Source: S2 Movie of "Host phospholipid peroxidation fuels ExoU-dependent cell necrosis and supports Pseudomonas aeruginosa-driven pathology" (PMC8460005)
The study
The authors ask how ExoU, a phospholipase that the bacterium Pseudomonas aeruginosa injects into host cells, affects those cells, and test whether host lipid peroxidation plays a part. They work with cultured cells, mice and human bronchial organoids.

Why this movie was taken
It is one of six movies comparing uninfected cells, cells given ExoU-expressing bacteria and cells given ExoU-deficient bacteria, each with or without ferrostatin-1, an inhibitor of lipid peroxidation. This one shows uninfected cells with 20 µM ferrostatin-1. The cells are immortalized mouse bone marrow-derived macrophages lacking Nlrc4, an inflammasome gene. Green is SYTOX green, a dye used to report plasma membrane permeabilization (cell death); it is overlaid on a grey image of the cells. Single panel. The printed time points run from 1 to 57, one every 150 s, so about 140 min in all. No scale bar is visible and the scale is not stated.

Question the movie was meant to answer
In uninfected macrophages kept with ferrostatin-1, do cells become SYTOX green-positive over time, and if so how many and when?

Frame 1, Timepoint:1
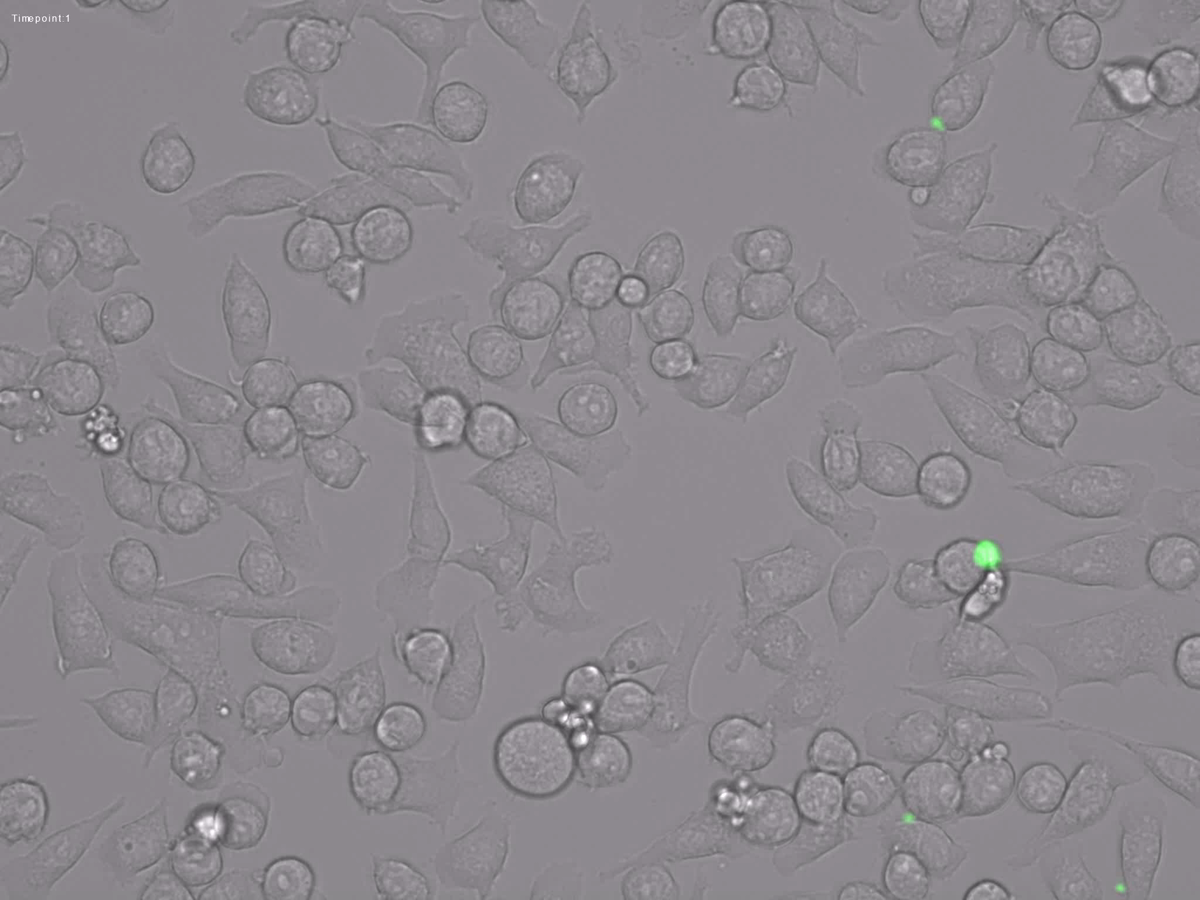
These immortalized macrophages keep SYTOX green out as long as their plasma membranes are intact; once a membrane becomes permeable, the dye enters, binds nucleic acid and fluoresces. One route to that failure is peroxidation of polyunsaturated phospholipids, which cells normally restrain with enzymes such as GPX4 and which ferrostatin-1 blocks by trapping lipid radicals. Losing Nlrc4 removes the inflammasome that senses bacterial flagellin and type III secretion components, so in the infected arms rapid NLRC4-driven pyroptosis should not mask the effects of ExoU. Here there are no bacteria, so the movie measures background death and whether the inhibitor itself is tolerated.

At the start the population is overwhelmingly intact: of well over a hundred cells, some spread and spindle-shaped with thin protrusions, others rounded and loosely attached, almost all exclude the dye. The very large round cell may be preparing to divide or be polyploid. The one strong SYTOX signal fills a compact body, smaller than its neighbours, pressed against a dye-negative round cell and beside a shrunken, refractile one; it is probably a condensed nucleus or corpse that predates filming. Three tiny positive specks look more like DNA-containing debris than whole dead cells. Several blebbed, grape-like clusters remain SYTOX-negative, perhaps apoptotic remains with membranes still sealed.

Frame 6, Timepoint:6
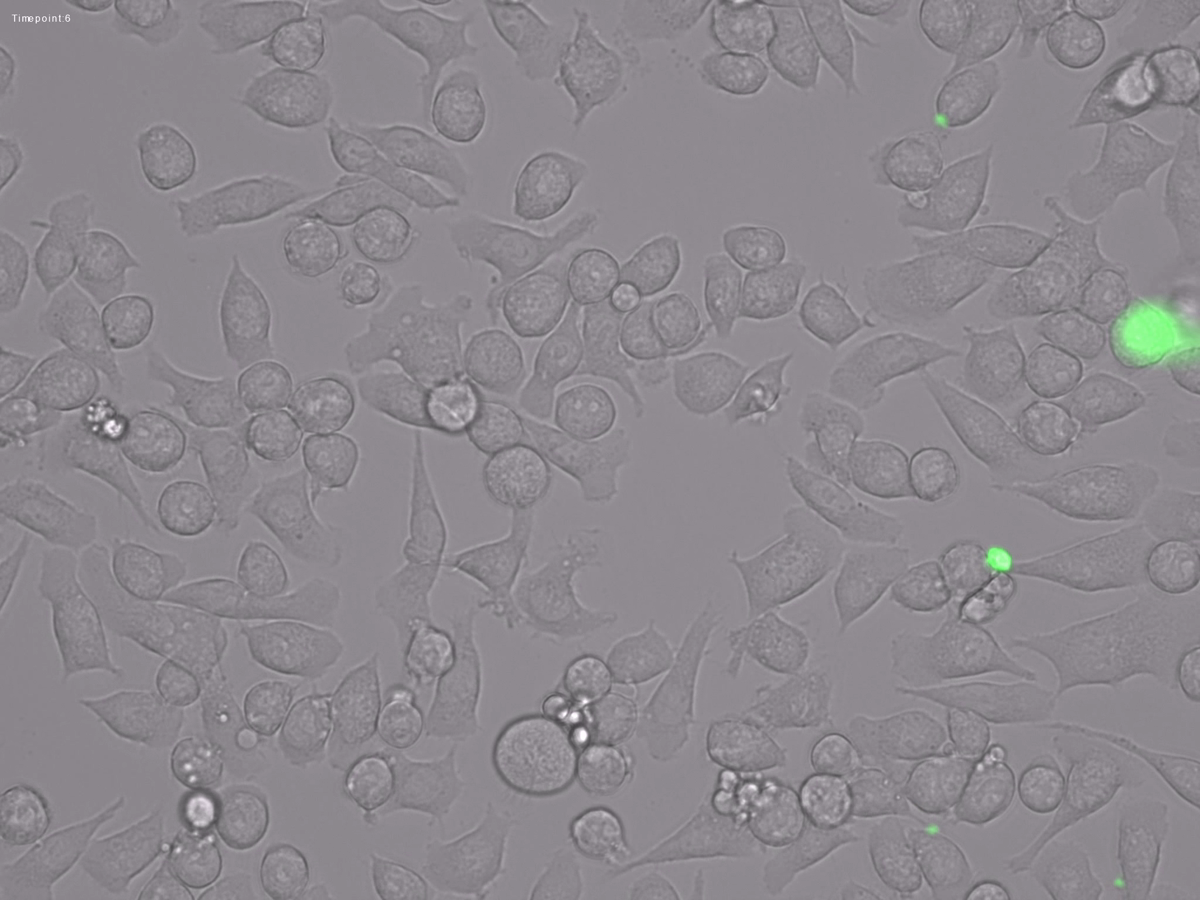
The population still keeps SYTOX green out, and the large new positive signal is best read as a dead cell drifting in, not a resident macrophage dying. It appears at the field margin at timepoint 5 and by timepoint 6 lies over the right-hand cell cluster. Its diffuse, out-of-focus glow suggests a floating corpse, or a small clump, above the adherent layer; the cell beneath was dye-negative one frame earlier and its outline persists. A rounded, dye-negative cell also travels through the lower part of the field much faster than its neighbours crawl, so loose cells are probably being carried by medium movement.

The attached macrophages remain active. A large, granular macrophage near the centre pulls in its tapered ends and becomes a sphere between timepoints 2 and 3, within 150 s, while the rounded cell touching it flattens. No nucleus is visible in the sphere, so mitotic rounding is possible, but nothing here reports chromosomes. The very large round cell has not divided. The original positive body stays bright beside its shrunken partner. So after about 12 min, ferrostatin-1-treated cells show no clear new permeabilization.

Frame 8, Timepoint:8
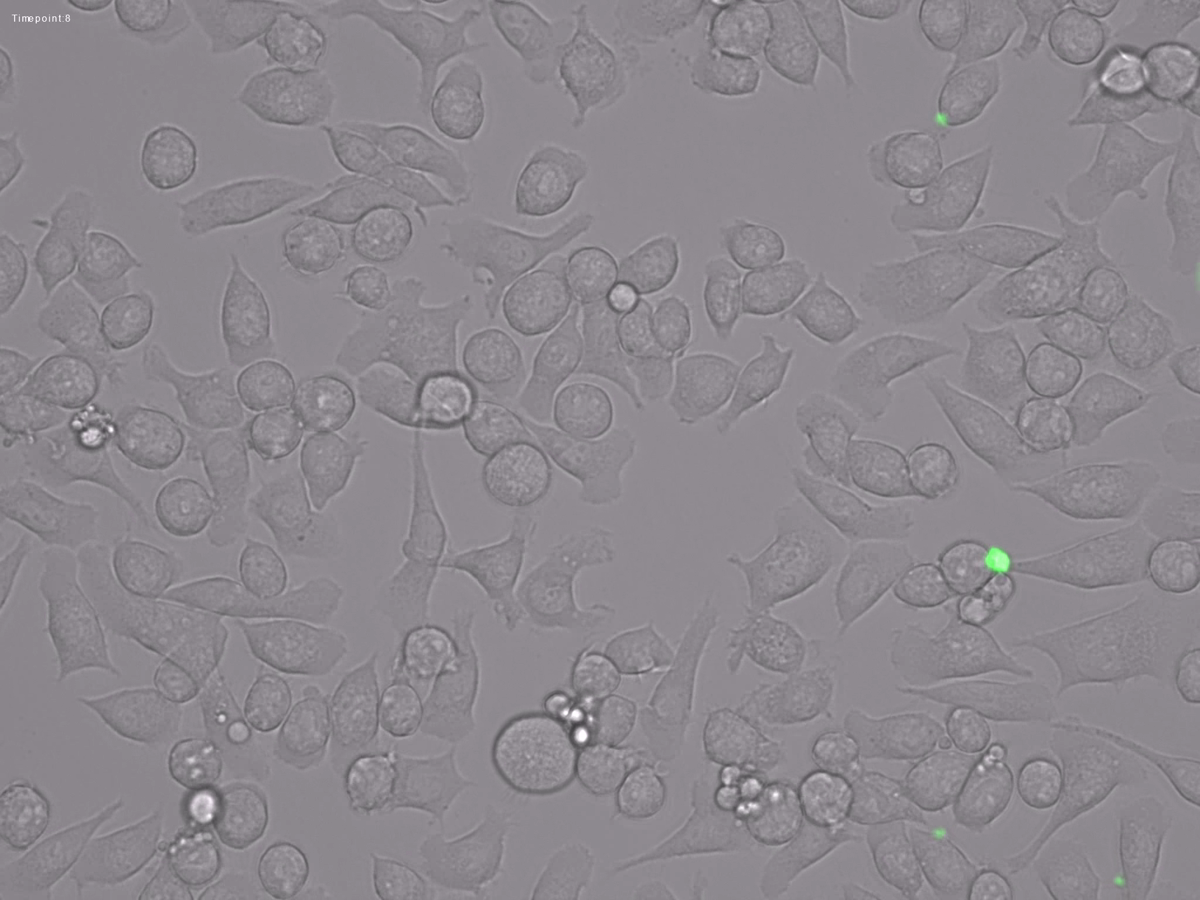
The macrophage layer is still sealed against SYTOX green, and the brief large signal is confirmed as a passing dead cell or clump. By timepoint 7 it has left the right-hand cluster, and the macrophage beneath is dye-negative with a clear outline. A resident cell that had lost its membrane barrier would be expected to stay stained, because the dye binds its nucleic acid. The faint glow at the right margin at timepoint 8 may be the same corpse or another one.

Living cells keep remodelling. A spindle-shaped macrophage near the centre loses its bright, refractile folds and becomes smooth within two frames, probably as membrane ruffles flatten. The loose round cell in the lower field continues toward the cluster beside the giant cell, still excluding dye; drift or weak adhesion could explain its speed. The compact positive body and three specks persist. At about 17 min, no resident cell has clearly become newly permeable.

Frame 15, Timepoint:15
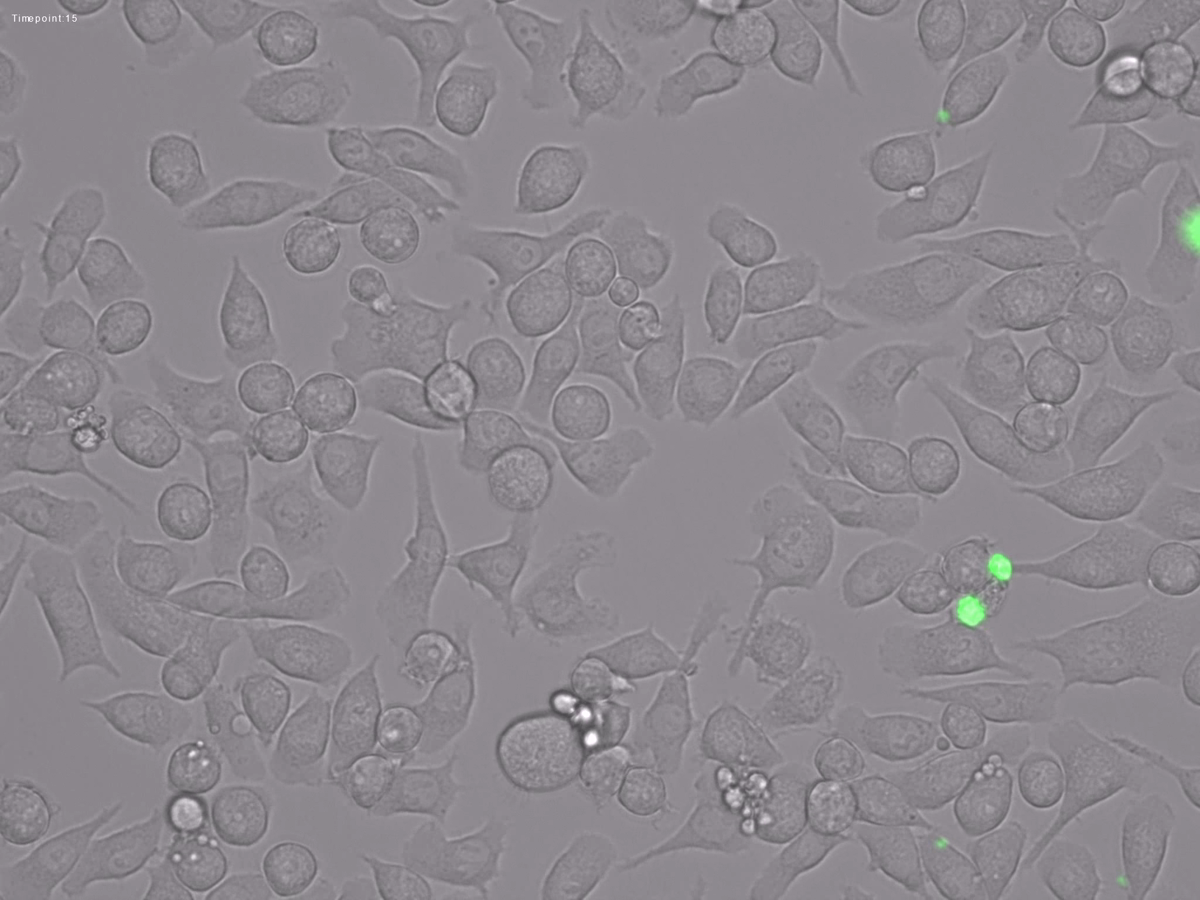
The first resident cell has now lost its membrane barrier: the shrunken, refractile partner of the original positive body. SYTOX green enters it faintly at timepoint 9 and fills a compact body by timepoint 10, about 20–22 min in, then stays. Its refractility collapses into granular remains, as expected when a sealed cell becomes leaky and its contents equilibrate with the medium. Because it was already shrunken at the start, this is probably secondary necrosis of an apoptotic cell that escaped clearance, though the cause of death is unknown. Ferrostatin-1 would not necessarily prevent a late failure of this kind. The round macrophage touching both bodies still excludes dye, so permeabilization has not spread to it.

The intermittent, diffuse glow over a spread cell at the right margin again fits a floating corpse. Elsewhere, a macrophage right of centre briefly retracts into a spiky shape at timepoint 10 and then respreads, remaining dye-negative. By 35 min, this is the only clear new permeabilization.

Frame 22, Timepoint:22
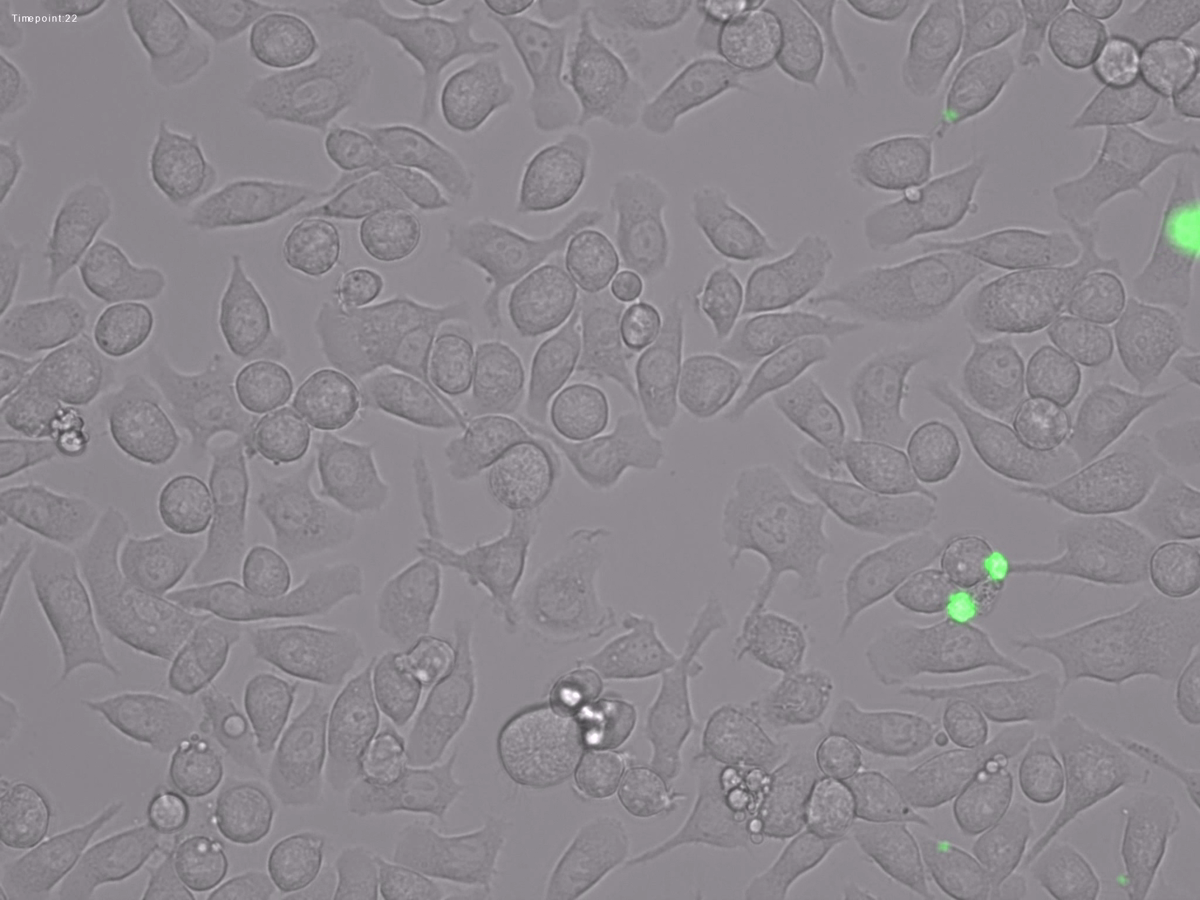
No further attached macrophage clearly loses its membrane barrier between 35 and 52.5 min. The glow over the spread cell at the right margin is no longer intermittent: from timepoint 16 it stays large and bright. Permeabilization of that cell's own nucleus is a possible explanation, but the signal is blurred, shifts slightly relative to nearby stained bodies, and lies over a cell that remains spread. A floating corpse that has lodged loosely there fits better, although the field edge hides part of it.

Living macrophages keep reshaping. A refractile, rounded cell near the centre loses its bright folds and settles into a smooth oval among its neighbours by timepoints 20–22, probably by readhering; rounding alone therefore did not mark death. Below it, a long spindle cell shortens its body away from a thin upper process, consistent with cytoskeletal contraction during migration. The two compact dead bodies stay stained, while the round macrophage touching them still excludes SYTOX green.

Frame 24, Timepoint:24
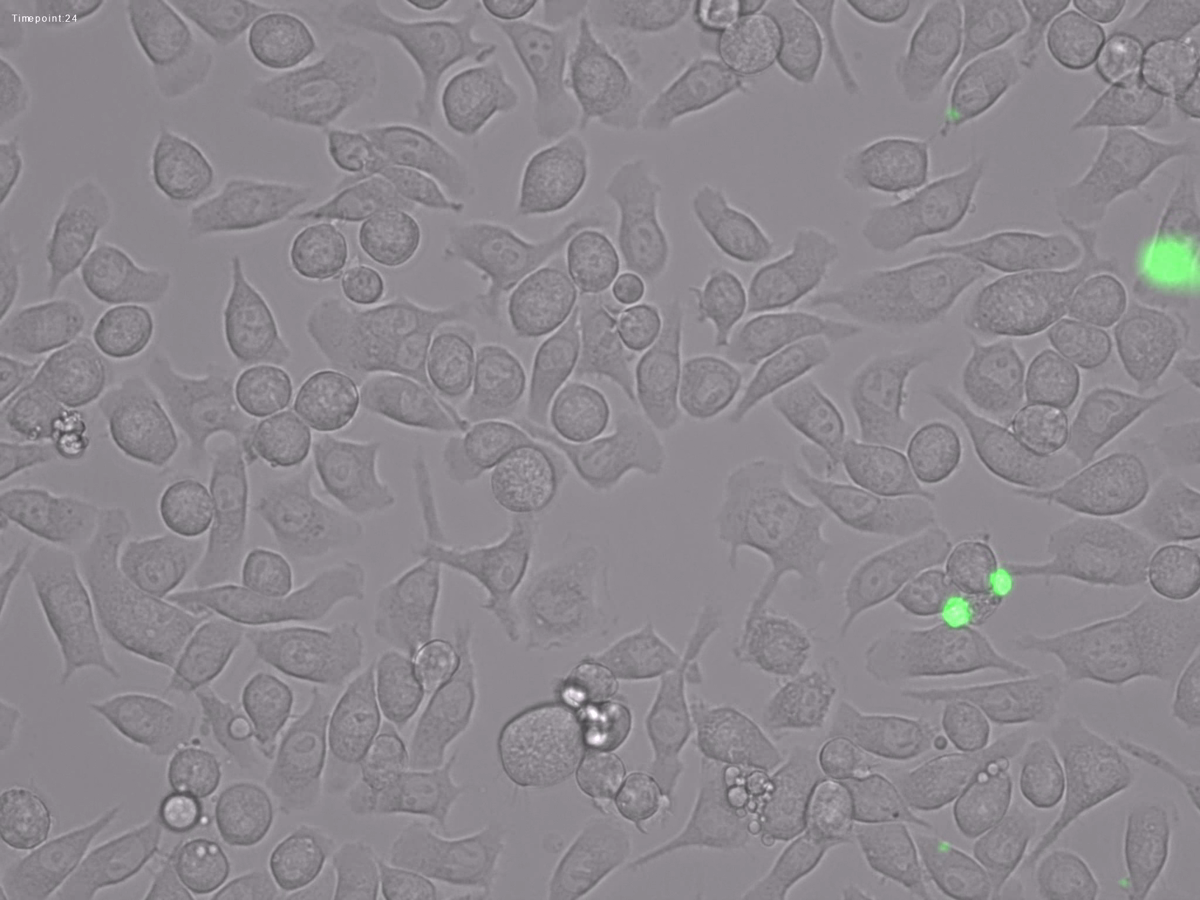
The large signal at the right margin now behaves like a loosely held corpse, as suspected. By timepoint 24 (about 57.5 min) it has slid inward and downward across the spread macrophage, while that cell keeps its extended shape and the attached neighbours barely move. A permeabilized nucleus inside that cell would be unlikely to move so far on its own, so this still does not count as a resident death.

No other macrophage newly admits SYTOX green. The two compact dead bodies stay stained, and one shifts around the edge of the round, dye-negative macrophage touching them. That living cell may be tugging on the remains, but no engulfment is visible.

Surface remodelling continues elsewhere: a small, irregular cell below a pair of round macrophages becomes smooth and round, and a spread cell near the centre loses its ruffled edge. Both exclude dye, which fits reversible cortical actin activity better than membrane failure.

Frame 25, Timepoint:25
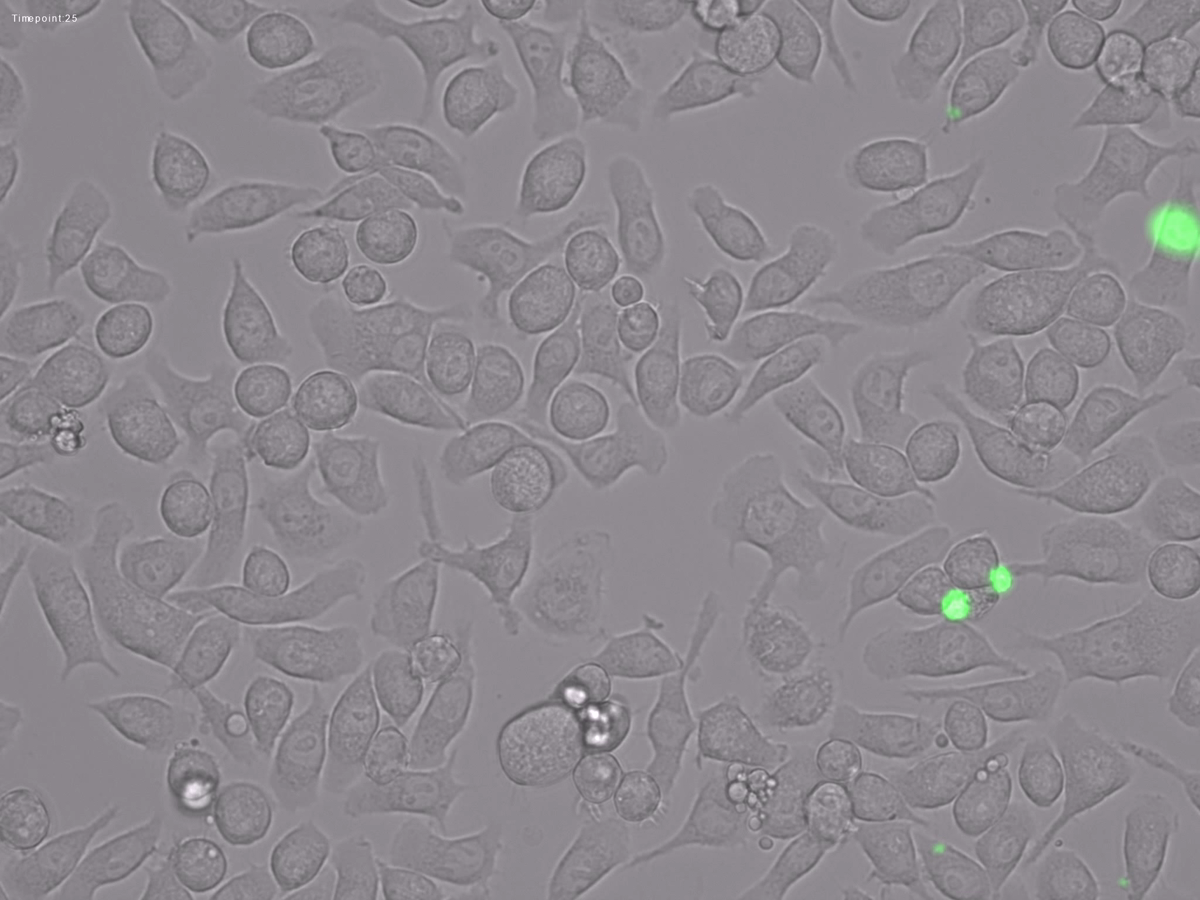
The macrophages remain sealed one hour into filming, with no new SYTOX green entry in an attached cell. The floating corpse at the right margin has swung back upward, exposing more of the spread macrophage beneath it, whose body is dye-negative. This reversal fits a loosely tethered dead cell rocking in the medium and further argues against that macrophage's own nucleus being the source. The two compact dead bodies stay stained, and the round macrophage touching them still excludes dye.

Surface remodelling continues. In the right-hand cluster, a round, refractile cell loses some of its brightness and shows an irregular, ruffled edge over its elongated neighbour, probably as it begins to readhere. A small cell right of centre becomes narrower and spiky, consistent with actin-driven retraction. In the lower left, a highly refractile loose body shifts up onto a round macrophage; it remains dye-negative, and contact alone does not show engulfment.

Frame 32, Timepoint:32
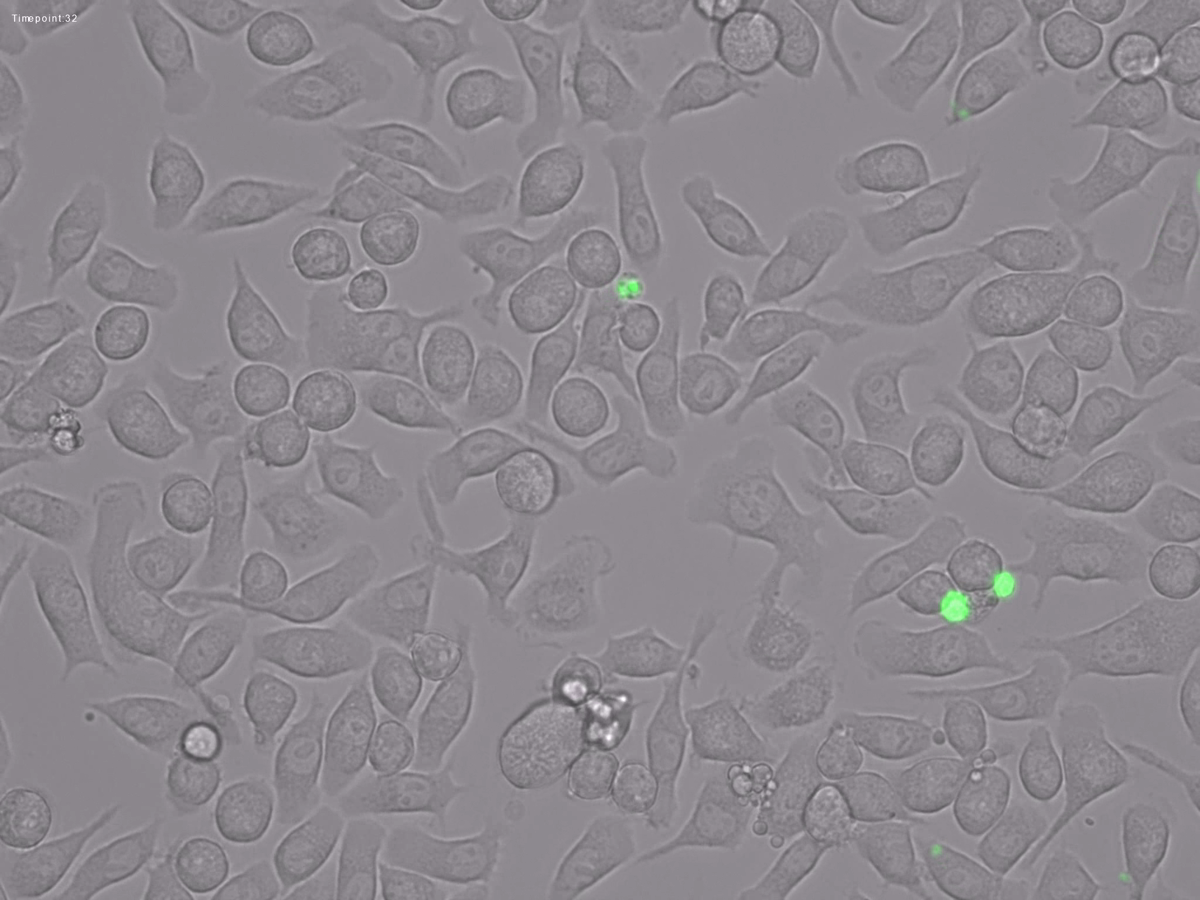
A second small body inside the field has now lost its membrane barrier, about 72.5 min in. Beside a round macrophage in the central cluster, a smooth, dye-negative sphere much smaller than its neighbours breaks into granules by timepoint 29, and SYTOX green lights several separate specks within it at timepoint 30 and persists. Fragmentation before dye entry, with DNA in pieces, fits an apoptotic body or shrunken apoptotic cell undergoing secondary necrosis. Its size argues against the sudden death of a healthy, full-sized macrophage, though what triggered it is unknown. The touching cells still exclude dye.

The corpse at the right margin has almost left the field by timepoint 32, and the spread macrophage it covered is intact and dye-negative, settling that this was not a resident death. The refractile body in the lower left has moved off the round macrophage, so it was not engulfed. The ruffled round cell in the right-hand cluster has not flattened, so my suggestion that it was readhering is unsupported.

